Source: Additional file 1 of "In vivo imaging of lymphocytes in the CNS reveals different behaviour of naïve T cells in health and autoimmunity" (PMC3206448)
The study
The authors use two-photon microscopy in anaesthetised mice, brain slices and lymph nodes to study how naïve CD4+ T cells behave in healthy and inflamed central nervous system tissue.

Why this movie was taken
It appears to show the brain stem of a living RAG1-/- mouse at the peak of experimental autoimmune encephalomyelitis (EAE), induced by transferred myelin-specific (2d2) Th17 cells. Naïve ovalbumin-specific OT-2 T cells expressing EGFP (green), sorted for CD4 and CD62L, were injected intravenously about 12 h before imaging. The same detector also collects second harmonic signal from ordered matrix such as collagen, so green need not always be a cell. Single panel; the printed clock runs from 0 to 31 min, about 1 min per frame. Scale bar 30 µm. Unsure: the listed caption instead describes tdRFP cells applied locally to a healthy mouse, but the text's file order and the green colour fit the EAE movie; the captions seem swapped.

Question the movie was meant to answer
Do naïve T cells in the brain stem of a mouse with EAE move or stay in place, and how?

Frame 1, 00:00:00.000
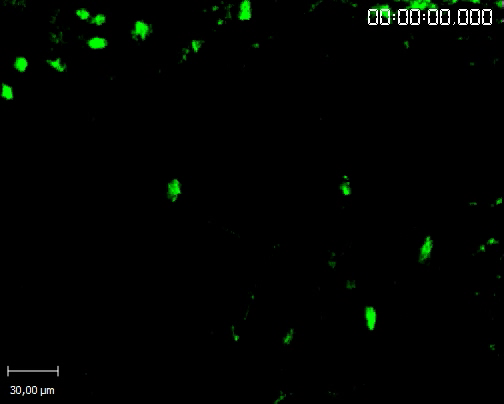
Naïve OT-2 CD4+ T cells lie scattered through what is probably the brain stem of a living mouse at peak EAE, about 12 h after entering the blood. Their receptors recognise ovalbumin, which should be absent here, so any movement should not depend on cognate antigen. In lymph nodes, naïve T cells crawl constantly, guided by chemokines and a stromal network, with actin pushing the front forward and myosin contracting the rear. Healthy brain largely excludes them. In EAE, transferred 2d2 Th17 cells inflame the tissue and loosen its barriers, and the RAG1-/- host has no lymphocytes of its own. The movie asks whether bystander naïve cells then move or stay put.

The EGFP-bright bodies are T-cell sized. Several near one edge are compact, about 8–12 µm across, while others deeper in the field stretch to roughly 14–17 µm. That elongation fits polarised, crawling cells, but a single frame cannot show movement, and cells squeezed in a vessel or tissue gap could look alike. Vessels are unlabelled, so I cannot tell which cells have left the blood. The dim, broken flecks and thin strands may be collagen second harmonic, cell debris or cells partly outside the optical section; whether they move should help separate these.

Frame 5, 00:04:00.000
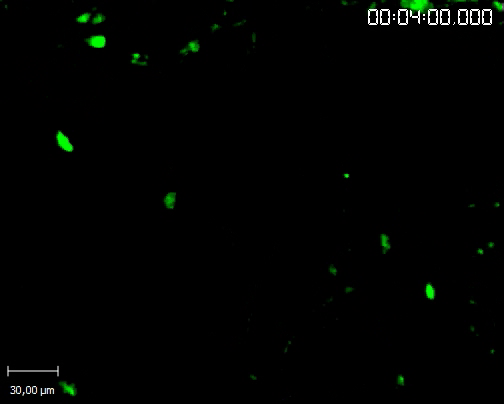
At least one naïve cell is crawling while others hold their place. An EGFP-bright OT-2 cell leaves the cluster near one edge and ends about 45–55 µm away, a net speed of roughly 11–13 µm/min. Which of two neighbours it was at the start is unclear, but either gives a similar speed. It stretches to about 15 µm along its path, fitting actin-driven extension in front and myosin contraction behind. Naïve T cells in lymph nodes average more than 10 µm/min (PMC4865483). Free blood flow would carry it away far sooner, though crawling inside a vessel remains possible.

The tissue itself slips about 10 µm by 3 min and springs back by 4 min, carrying the small flecks and a bright edge cell together. The edge cell ends within about 2 µm of its start, so it is anchored, while the crawler's net travel is its own; only its last, longest step is inflated by the rebound. The cell deeper in the tissue ends about 7 µm away, fading and returning with focus. Cells farther across rearrange too, but their identities are uncertain. Locomotion without expected antigen probably relies on local adhesion or chemokine cues, untested here.

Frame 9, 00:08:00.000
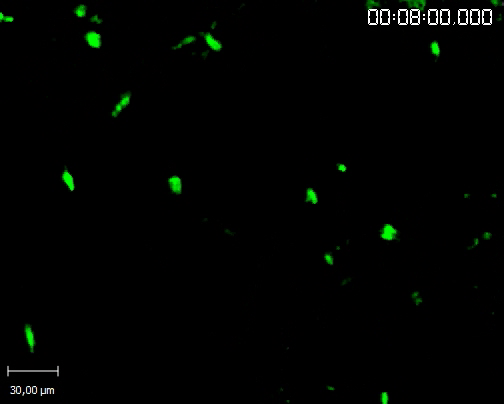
Several naïve OT-2 cells are now crawling, independently and in a stop-and-go way. The earlier crawler stays within a few micrometres for about three minutes while folding into a curved shape and straightening again, as a T cell might when choosing a new front. It then appears about 28 µm farther on within a minute. Near that edge the tissue springs back in the same direction by up to about 13 µm, so its own step may be nearer 15 µm. A second cell leaves the edge cluster at roughly 10 µm/min, stretching to about 16 µm. A third covers over 30 µm, fast at first, then slowing. Their differing directions argue against tissue drift or a shared flow.

The deeper cell again moves only somewhat more than the tissue and flecks, so it stays largely anchored. Many cells fade together at minute 7 and some return, best explained by a focus shift, so new bodies need not be arrivals. Intermittent crawling without expected antigen fits actomyosin-driven searching, perhaps along inflammation-induced matrix or chemokines, though these frames cannot test that.

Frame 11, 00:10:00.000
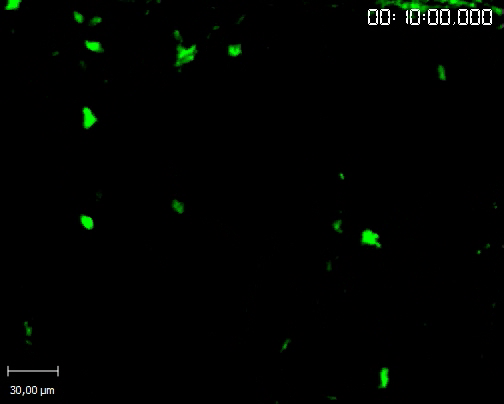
Crawling naïve OT-2 cells and stationary neighbours still share the tissue. One cell crawls about 28 µm deeper in two minutes, and its persistent course remains at roughly 12 µm/min after allowing for about 5 µm of tissue drift in the second minute. It shortens from an elongated to a compact body, probably as its rear catches up. Another cell veers away from the central field, covering about 15 µm and then slowing, while its stretched, beaded body becomes a broad wedge. A neighbour near the edge barely moves at first, then covers over 10 µm.

The strongest evidence against drift is a cell at the opposite edge, which crawls back against it. Meanwhile one bright edge cell shifts only with the flecks, so it stays put, and a branched one beside it reshapes without clear travel, perhaps probing or overlapping another cell. Such uncoordinated starts and pauses suggest each cell sets its own actomyosin-driven direction, with no visible common gradient or flow.

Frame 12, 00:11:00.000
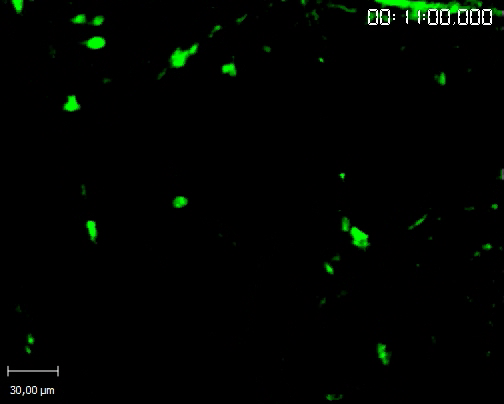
Naïve OT-2 cells keep crawling independently, and this minute tests that well because the small flecks barely shift, so tissue drift contributes little. The wedge-shaped cell moves about 14 µm farther from the central field. A cell near the edge moves roughly 11 µm inward, bending and keeping a thin strand behind it, probably a uropod or retracting membrane. At the opposite edge, another cell advances about 14 µm. These divergent paths again argue against one shared flow or gradient.

The compact cell beyond the wedge moves only about 6 µm but stretches to roughly 14 µm, as if extending a new front before its rear contracts. The deeper cell shifts about 3 µm and rounds up, and a bright edge cell hardly moves, so anchored cells persist.

The branched cell gathers into a rounder body with one arm. That arm lines up with thin strands that have come into focus, so it may be a matrix fibre beside the cell; guidance by it remains speculative.

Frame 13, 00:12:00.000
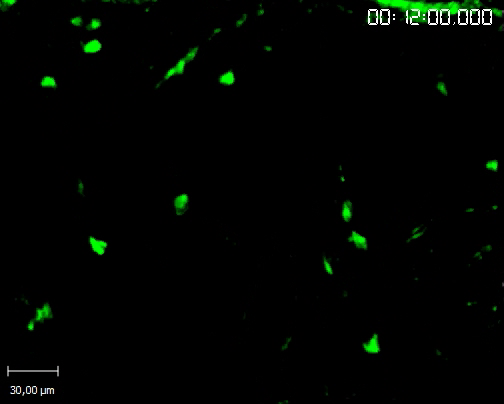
Naïve OT-2 cells keep crawling on separate courses, and the small flecks shift only about 1–2 µm, so most of this movement belongs to the cells. The wedge-shaped cell is fastest, covering about 18 µm farther from the central field and shortening to a compact dome, probably as its rear catches up. The cell that stretched last minute now advances about 10 µm, its body broadening into a fork. This fits a front extended before the rear contracted, and the fork may be two competing protrusions. The opposite-edge crawler covers about 9 µm, while the strand-trailing cell slows to about 5 µm and loses its strand, as a retracting uropod would. The deeper cell elongates to about 13 µm almost in place.

The branched cell's rounded body gives way to a narrow line about 35 µm long, joining strands already present at both ends. That is long for one T cell, so it probably combines a cell stretched along a matrix fibre with the fibre itself, though a focus change could contribute.

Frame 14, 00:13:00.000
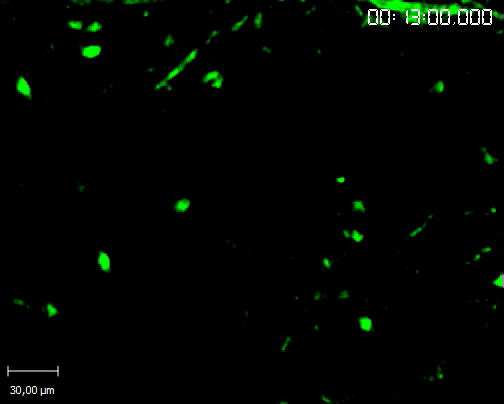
Naïve OT-2 cells keep crawling on separate courses while anchored neighbours hold still. The dome-shaped cell moves another 15 µm or so away from the central field and lengthens to about 14 µm, with its long axis oblique to its last step, possibly because it is starting to turn. The forked cell merges into a single spindle and advances about 10 µm along its long axis, as if one of two competing fronts had won. The opposite-edge crawler moves about 12 µm the other way, against a drift of 1–2 µm, and rounds up.

The deeper cell only rounds up in place, so shape change does not require travel.

The long line keeps its place and straightens in register with neighbouring strands, which strengthens a matrix-fibre reading; the cell stretched along it that I proposed earlier is now less certain. More strands brighten together, suggesting a focus shift, so the bright body newly visible at the far side need not be an arrival.

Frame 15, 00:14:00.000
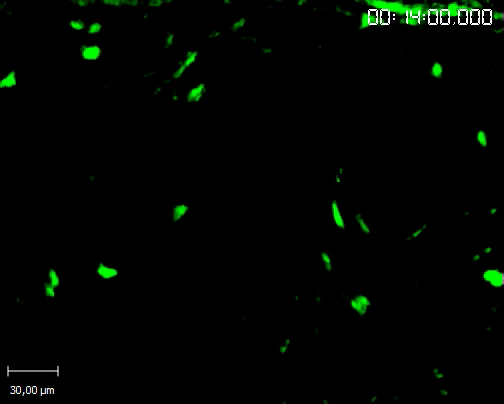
Naïve OT-2 cells crawl hard this minute while the small flecks stay almost still, so the tissue contributes little to their movement. On the far side of the tissue, three well-separated cells advance about 10–12 µm in nearly the same direction, one broadening as it goes. This softens my earlier view that there is no common cue: local guidance is possible, but so is chance, since the folded cell near the fibre straightens into a spindle and moves about 13 µm roughly the opposite way.

Two neighbouring cells near the deeper part of the far side become slender, the longer about 17 µm, as if squeezing through narrow gaps; which was which is uncertain. Another cell shifts about 6 µm while its long axis swings sharply, probably forming a new front. The deeper cell moves only about 4 µm and becomes wedge-shaped, and the bright edge cell stays anchored.

The long line shortens to about 20 µm with one end fixed as neighbouring strands dim, consistent with fibre leaving focus.

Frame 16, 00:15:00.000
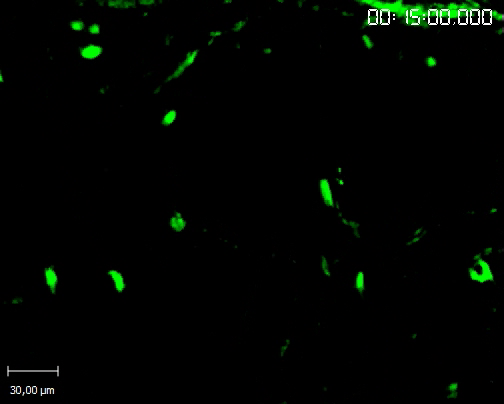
Naïve OT-2 cells make some of their longest steps so far while reference flecks and the bright edge cell stay put, so this is true crawling. The spindle cell that left the fibre keeps its heading, covers about 22 µm and shortens to a compact oval, probably as its rear catches up.

On the far side, two cells each advance about 14 µm in similar directions. One gains a blunt, broad front; the other goes from a ragged body to a slim spindle with a trailing tip, fitting front protrusion with rear contraction. That keeps a local cue or shared tissue track possible, but unproven. A dim slender cell beside them gives way to a beaded strand, which could be that cell stretched, or matrix.

A cell near the far edge shifts about 8 µm and curls around a dark gap, perhaps embracing an unlabelled obstacle. The deeper cell rounds up and moves about 6 µm, so "anchored" was too strong; it creeps slowly. The fibre lengthens again in register, supporting focus changes.

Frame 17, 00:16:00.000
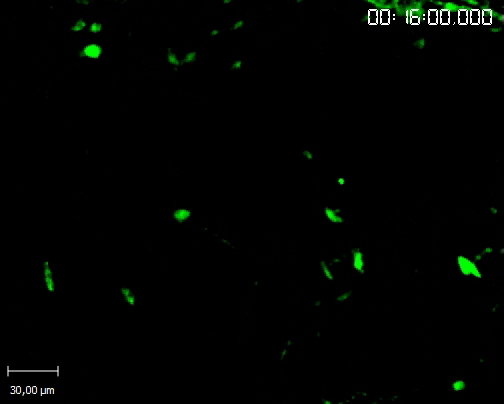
Naïve OT-2 cells keep crawling while the flecks and bright edge cell stay put, so the steps are their own. One far-side spindle keeps its heading for about another 12 µm and broadens, as if its rear caught up. The curled cell closes its dark gap, becomes a solid, pointed body about 17 µm long and moves roughly 8 µm. The gap was therefore transient, and a membrane fold is now as likely as the obstacle I suggested.

Where the blunt-fronted cell was, no cell remains. A forked crescent lies about 14 µm behind it, near the former beaded strand, so either this cell turned back or the strand was another cell now gathering itself, while the first moved on and dimmed.

Toward the opposite side, one cell advances about 11 µm and another thins to 18 µm almost in place. The deeper cell creeps about 5 µm. The spindle that left the fibre has no clear successor and probably left the optical section.

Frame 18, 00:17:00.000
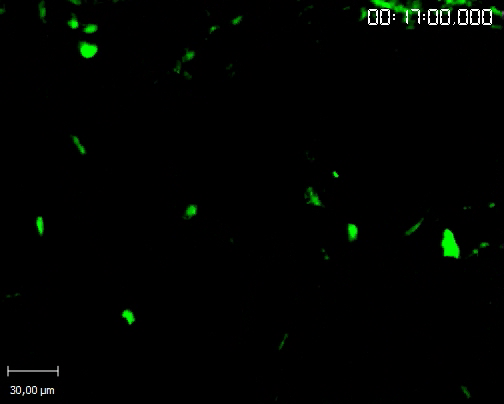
Naïve OT-2 cells make long steps this minute, but the tissue drifts too: small flecks shift about 3–5 µm, so part of the far-side movement is passive. Even so, three cells there outrun the flecks in roughly the drift direction, each travelling 16–17 µm, or about 12–14 µm after correction. The pointed cell broadens into a wedge with a blunt rear, the spindle shortens to about 11 µm, and the forked crescent becomes ragged and dim. The crescent moving forward, along its neighbours' heading, slightly favours the strand having been a second, following cell rather than a cell turning back.

This strengthens the case for a local cue or shared tissue track, but not a field-wide one: on the opposite side, a cell crawls about 12 µm against the drift and becomes compact. The deeper cell creeps about 6 µm, also not with the drift.

Two slender cells have no clear successors while new spindles appear with no close predecessors, probably by crossing the optical section.

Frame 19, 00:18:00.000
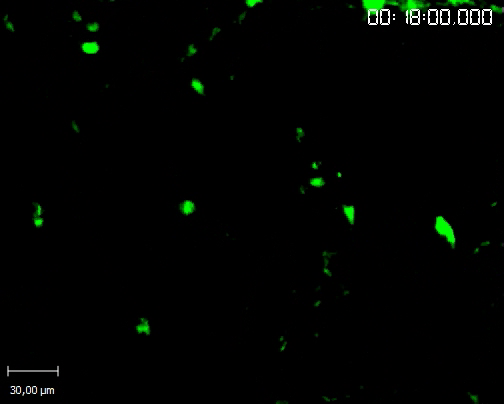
Naïve OT-2 cells on the far side keep their shared heading for another minute, and this time the flecks and bright edge cell shift only about 1–2 µm, so the movement is mostly their own. The short spindle advances about 11 µm and becomes a wedge, broad in front with a tapered tail. The cell with the blunt rear moves about 8 µm and draws that rear into a narrow tail, stretching to about 20 µm. Both shapes fit a leading edge with a contracting uropod. The ragged cell probably becomes a compact oval about 9 µm on, but fragments nearby make its identity less sure.

A dimmer spindle toward the opposite side takes a similar course, yet the crawler near it moves about 10 µm nearly the other way, gaining short protrusions. This keeps local guidance possible and a field-wide cue unlikely. The deeper cell rounds up with little travel.

One slender cell disappears, while a bright body and a branched strand appear, more likely focus changes than arrivals.

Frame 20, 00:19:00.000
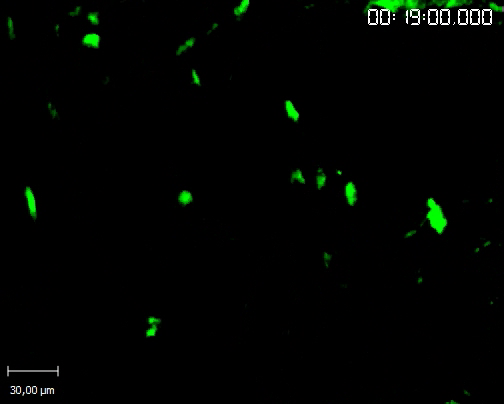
Naïve OT-2 cells on the far side keep crawling on their shared heading. Drift is uneven: small flecks there shift only about 1–3 µm, while the bright edge cell, its neighbour and the deeper cell slip together by 4–6 µm, so that slip is probably mostly tissue.

The wedge-shaped cell advances about 12 µm and fills out into a 14 µm oval, its tapered tail drawn in. The large tailed cell moves about 10 µm and reverses its outline, with a narrow front and a bulky rear, as if a new protrusion leads while the retracted tail adds bulk behind. A thin strand beside it could be matrix entering focus or a fine process.

On the opposite side, a beaded body becomes a smooth 20 µm spindle travelling about 9 µm. The nearby counter-moving crawler slows to about 5 µm and becomes two-lobed, perhaps pinched at a narrow gap.

The compact oval has two possible dim successors, so its path is lost. A bright spindle about 15 µm beyond a ragged body may be that cell entering focus.

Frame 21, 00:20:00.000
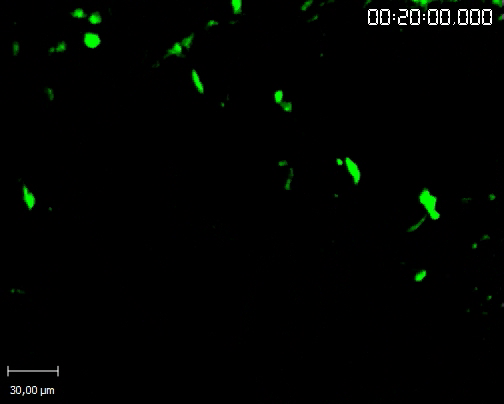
Far-side OT-2 cells keep crawling on their shared heading, and the large cell now appears to complete a step. Its bulk moves from the rear into the narrow front seen last minute, leaving a necked, knob-ended tail. This fits myosin contraction pushing the cell body forward through a tight space. It advances about 8 µm, of which flecks nearby suggest 3 µm is drift. The strand beside it becomes continuous but shifts about as far as the flecks, favouring matrix over a cell process.

The oval cell outruns it, covering about 14 µm (11 µm corrected) and stretching into a 17 µm spindle. Beyond it, another cell moves about 8 µm and divides into two joined lobes, brighter in front. Across the field, the long spindle's rear draws in about 6 µm while its front barely moves, although dimming may exaggerate this.

The deeper cell and the two-lobed crawler vanish together. The slow deeper cell is unlikely to have crawled away, so a focus shift is the better explanation.

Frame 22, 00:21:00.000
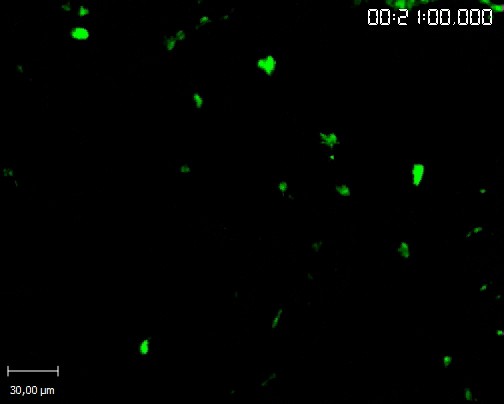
Far-side OT-2 cells take some of their longest steps yet, but the tissue lurches too. Small flecks and the anchored edge cells slip together by about 6–8 µm, so much of the apparent gain is passive. After correcting for that, the large cell still travels about 14 µm on the shared heading. Its knobbed tail is gone, leaving a broad front over a tapered rear, as expected once myosin contraction has drawn the tail in.

The spindle behind the two-lobed cell probably becomes the dim, many-pronged body about 17 µm on, perhaps probing with several protrusions while partly out of focus. The two lobes seem to merge into one bright three-cornered cell about 18 µm on, though one lobe being a separate cell that left focus is possible.

Elsewhere a spindle crawls about 12 µm against the drift and shortens, so the shared heading remains local. The strand beside the large cell disappears as new strands and bodies appear, suggesting a focus shift rather than arrivals.

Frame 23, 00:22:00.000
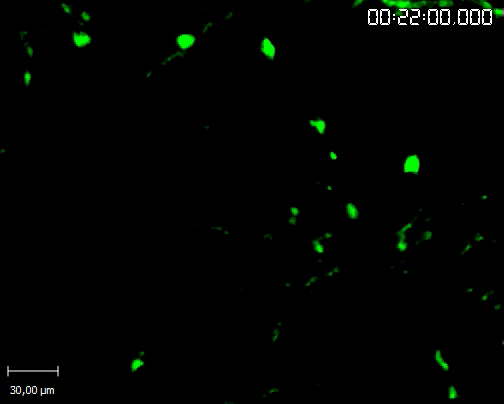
The far-side OT-2 cells keep their shared heading although the tissue now slips back, supporting active crawling over passive drift. The anchored edge cells and several flecks shift about 3–4 µm the opposite way, so raw steps understate the cells' effort. The three-cornered cell moves about 10 µm (13 µm corrected) and smooths into a short spindle. The many-pronged cell covers a similar distance and becomes a compact wedge with one side arm, as if its competing protrusions had been withdrawn; better focus may contribute. The large cell slows to about 7 µm (10 µm corrected) and becomes a dome with a flat rear, probably because its tapered rear has been drawn in.

Two nearby cells apparently travel nearly the opposite way, still about 10–13 µm after correction, one becoming two-lobed. Neighbours therefore differ in direction even locally, weakening the case for one regional gradient; separate tissue tracks remain possible.

Strands brighten together, so the bright body newly visible along one of them probably entered focus.

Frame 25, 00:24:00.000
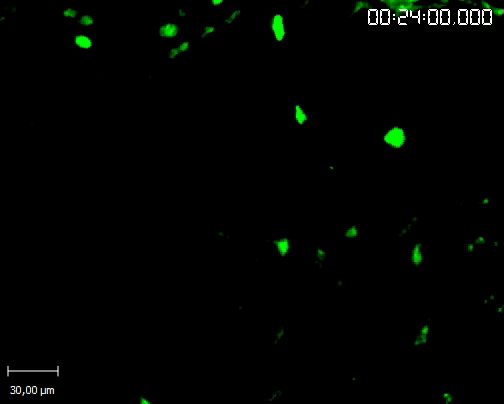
Naïve OT-2 cells keep crawling with pauses and bursts, and the anchored edge cell and flecks drift only about 2–3 µm, then 1 µm. The large cell first slows to about 5 µm, with a short arm jutting behind it, then surges about 14 µm on its old heading and becomes a broad, blunt-cornered body without the arm. Late retraction of a side protrusion or uropod fits this.

The wedge's side arm lengthens first, and the cell then follows it for about 9 µm, ending as a spindle. So that arm was probably a new front, not a leftover protrusion as I implied. Another far-side cell rounds up, then moves about 15 µm on a similar heading.

Two nearby cells still go nearly the opposite way, and a crawler leaves across the field edge. These persistent, mixed directions argue against one regional gradient. The body along the strand holds still, then shifts about 10 µm while nearby strand pieces stay close to place, so it is probably a motile cell, not matrix.

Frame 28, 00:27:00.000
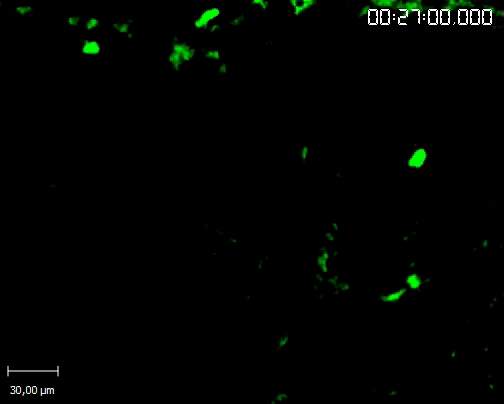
Naïve OT-2 cells crawl into close proximity from opposite directions while the tissue lurches. The anchored edge cell slips back about 4 µm, forward 7 µm, then 2–3 µm, so drift takes up much of the raw steps. One far-side cell advances about 11 µm and then slows. A second approaches from the other way in steps of about 16 and 10 µm, part of that path against the drift. By 26 min they lie about 10 µm apart, and they end as a bright round body touching a slender, tapered one. Overlap in depth could mimic contact; with no expected antigen, I would not call it a synapse.

The large cell turns back. After allowing for drift it moves about 5–8 µm in each of two minutes roughly against its earlier heading, then nearly stops and compacts into an oval, as if its old front had been withdrawn and a new one formed behind. The spindle above apparently turns back too, by about 7–12 µm per minute after drift, while shrinking to a dim sliver, probably as it leaves the optical section.

The body that left the strand keeps moving toward the anchored cell but dims. A different, ragged body now brightens on the strand itself, and ragged fragments appear deeper; these could be matrix or partly focused cells.

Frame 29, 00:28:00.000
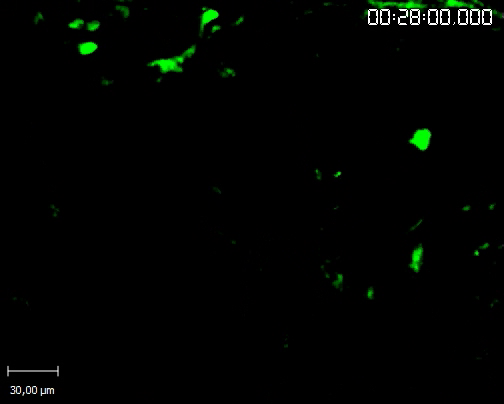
The two naïve OT-2 cells that touched a minute ago separate, so their contact was brief. The round cell probably stretches to about 16 µm and moves roughly 14 µm along the far side's usual heading. The slender one probably becomes the small, dim body about 14 µm farther along its own long axis. They end about 35 µm apart while flecks and the anchored edge cell shift only a few micrometres, so both crawled. Their positions fit two cells that passed each other and went on, without either being turned back. Parting this quickly fits a chance encounter between searching cells, not a stable, antigen-driven conjugate, though they may only have overlapped in depth.

The large cell ends its pause and abandons its reversal, surging about 12 µm roughly along its earlier heading and broadening with a short side point, perhaps a trial protrusion. Its stop-and-go rhythm thus continues.

The ragged body that brightened on the strand stretches to nearly 30 µm, its leading tip about 10 µm closer to the anchored cell and an arm trailing along the strand. That is long for one T cell, so part may be matrix or a second cell.

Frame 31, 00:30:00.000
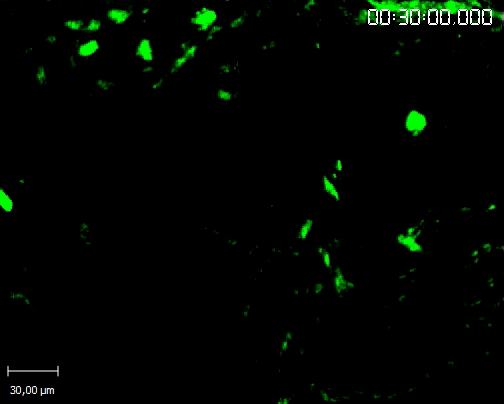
Naïve OT-2 cells keep crawling by separate routes while the anchored edge cell shifts only 1–2 µm per minute. The long body beside it pulls away from its supposed trailing arm, moving about 10 µm in each minute while compacting to about 14 µm. The arm stays behind in line with the strand, so it was not part of that cell; matrix or a second cell remains possible.

The stretched far-side cell contracts to about 12 µm, then swings and lengthens obliquely to roughly 16 µm as it meets a thin strand. It moves only 6–8 µm per minute, so it may be choosing a new front at an obstacle or adhesive fibre, though depth overlap is possible. The large cell slows to about 4 µm, then makes an 8 µm step and rounds up, changing heading only modestly.

A bright spindle enters from the opposite edge, apparently after a sliver of it showed a minute earlier. Elsewhere, many strands and dim bodies brighten together, favouring a focus change over widespread recruitment.

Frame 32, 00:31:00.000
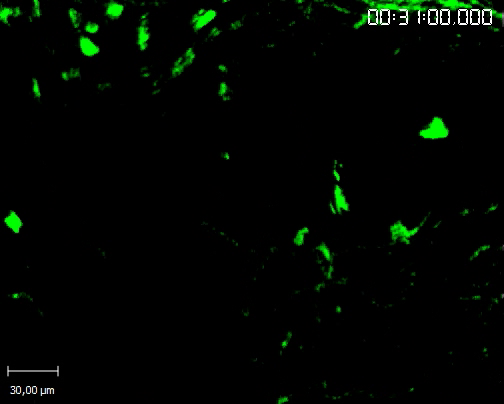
Naïve OT-2 cells are still crawling at the end of the movie, about as fast as in its first minutes, while the reference flecks shift only about 1 µm. The large cell surges about 13 µm after its slower spell but veers sharply, by roughly a right angle or more from its last step, and turns from a rounded body into a broad, three-cornered one. This fits a new front forming on its side and another burst in its stop-and-go rhythm. The cell entering from the opposite edge advances roughly 13 µm and shortens to a compact diamond. Another spindle moves about 9 µm and opens into a wedge with a split front, possibly competing protrusions, leaving slivers behind that could be matrix.

The far-side cell at the strand moves about 7 µm and gathers into a ragged body with an arm lying along that strand. It may be holding the fibre, though the arm could be the fibre itself. A bright edge cell stays put.

So the movie supports intermittent crawling by many cells beside slow or anchored neighbours. Known antigen is not expected to drive it; the guiding cues, and whether each cell lies in tissue or vessel, remain untested.

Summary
Naïve OT-2 CD4+ T cells crawl through what is probably EAE-inflamed brain stem, beside others that barely move. In other tissues, T cells crawl by pushing out an actin-rich front and contracting the rear with myosin, guided by adhesion and chemokines (PMC4865483). The shape changes here fit that cycle, though no molecule was labelled. By 4 min one EGFP-bright cell had left the edge cluster at about 11–13 µm/min, and by 8 min several were crawling in different directions. Between 12 and 13 min a forked cell merged into one spindle and moved on. From 17 to 22 min several far-side cells shared a heading, even when the tissue slipped back, while some neighbours went the opposite way. One large cell alternated surges with pauses, turned back between 24 and 26 min, resumed by 28 min and veered sharply at 31 min. Two cells met at 26–27 min and had apparently passed each other by 28 min. The bright edge cell shifted mainly with the tissue, and the deeper cell crept slowly. Focus shifts explain many apparent arrivals and losses.

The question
Many naïve T cells move, by stop-and-go crawling with repeated shape change and turns, while a few stay in place. The movie shows this clearly. Typical active steps were 8–15 µm per minute, separated by pauses. The best evidence comes at 11–12 and 14–16 min, when reference flecks hardly shifted, and at 22 min, when cells advanced against tissue drift. The edge cell present from 0 to 31 min shows the stationary behaviour. The paper's second movie shows red-labelled cells, which fits the healthy-mouse description and supports my reading that the captions are swapped. Its cells mostly stay in clusters, with a median step of about 1 µm per minute, against about 8 µm here by the same kind of nearest-neighbour matching. Those cells were probably applied locally, so delivery as well as disease differs between the two movies. How the cells are guided is only partly answered: ovalbumin is not expected here, but cues and vessels are not shown.

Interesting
1. Three edge bodies, the bright cell and two smaller neighbours, stay grouped through 31 min while other cells crawl past. They could be tethered to vessels or antigen-presenting cells, or be dying. I am confident they stay, but not why. Vessel dye, a CD11c reporter and a death marker would help.

2. Some cells share headings (17–24 min) while neighbours oppose them, and a cell lies along a strand at 31 min. Tissue tracks could allow travel both ways. In the paper's third movie, one cell follows a second harmonic strand for nearly 40 µm in 10 min while several neighbours stay put. In infected brain, CD8 T cells travel along reticular fibres that are absent from healthy tissue (PMC5063845). My confidence for this movie is still low, because tracks are few, depths overlap and matrix is not separated from cells. Separate second harmonic detection with 3D tracking could test alignment, and chemokine-receptor blockade could test for a gradient.

3. The large crawler reaches about 19 µm long and 10 µm wide at 17 min, bulky for a naïve T cell. It could be activated, two cells together, or a phagocyte that took up EGFP, but bright signal may exaggerate its size. My confidence is low to moderate. Finer depth sampling, CD44/CD69 staining and a myeloid reporter would separate these.

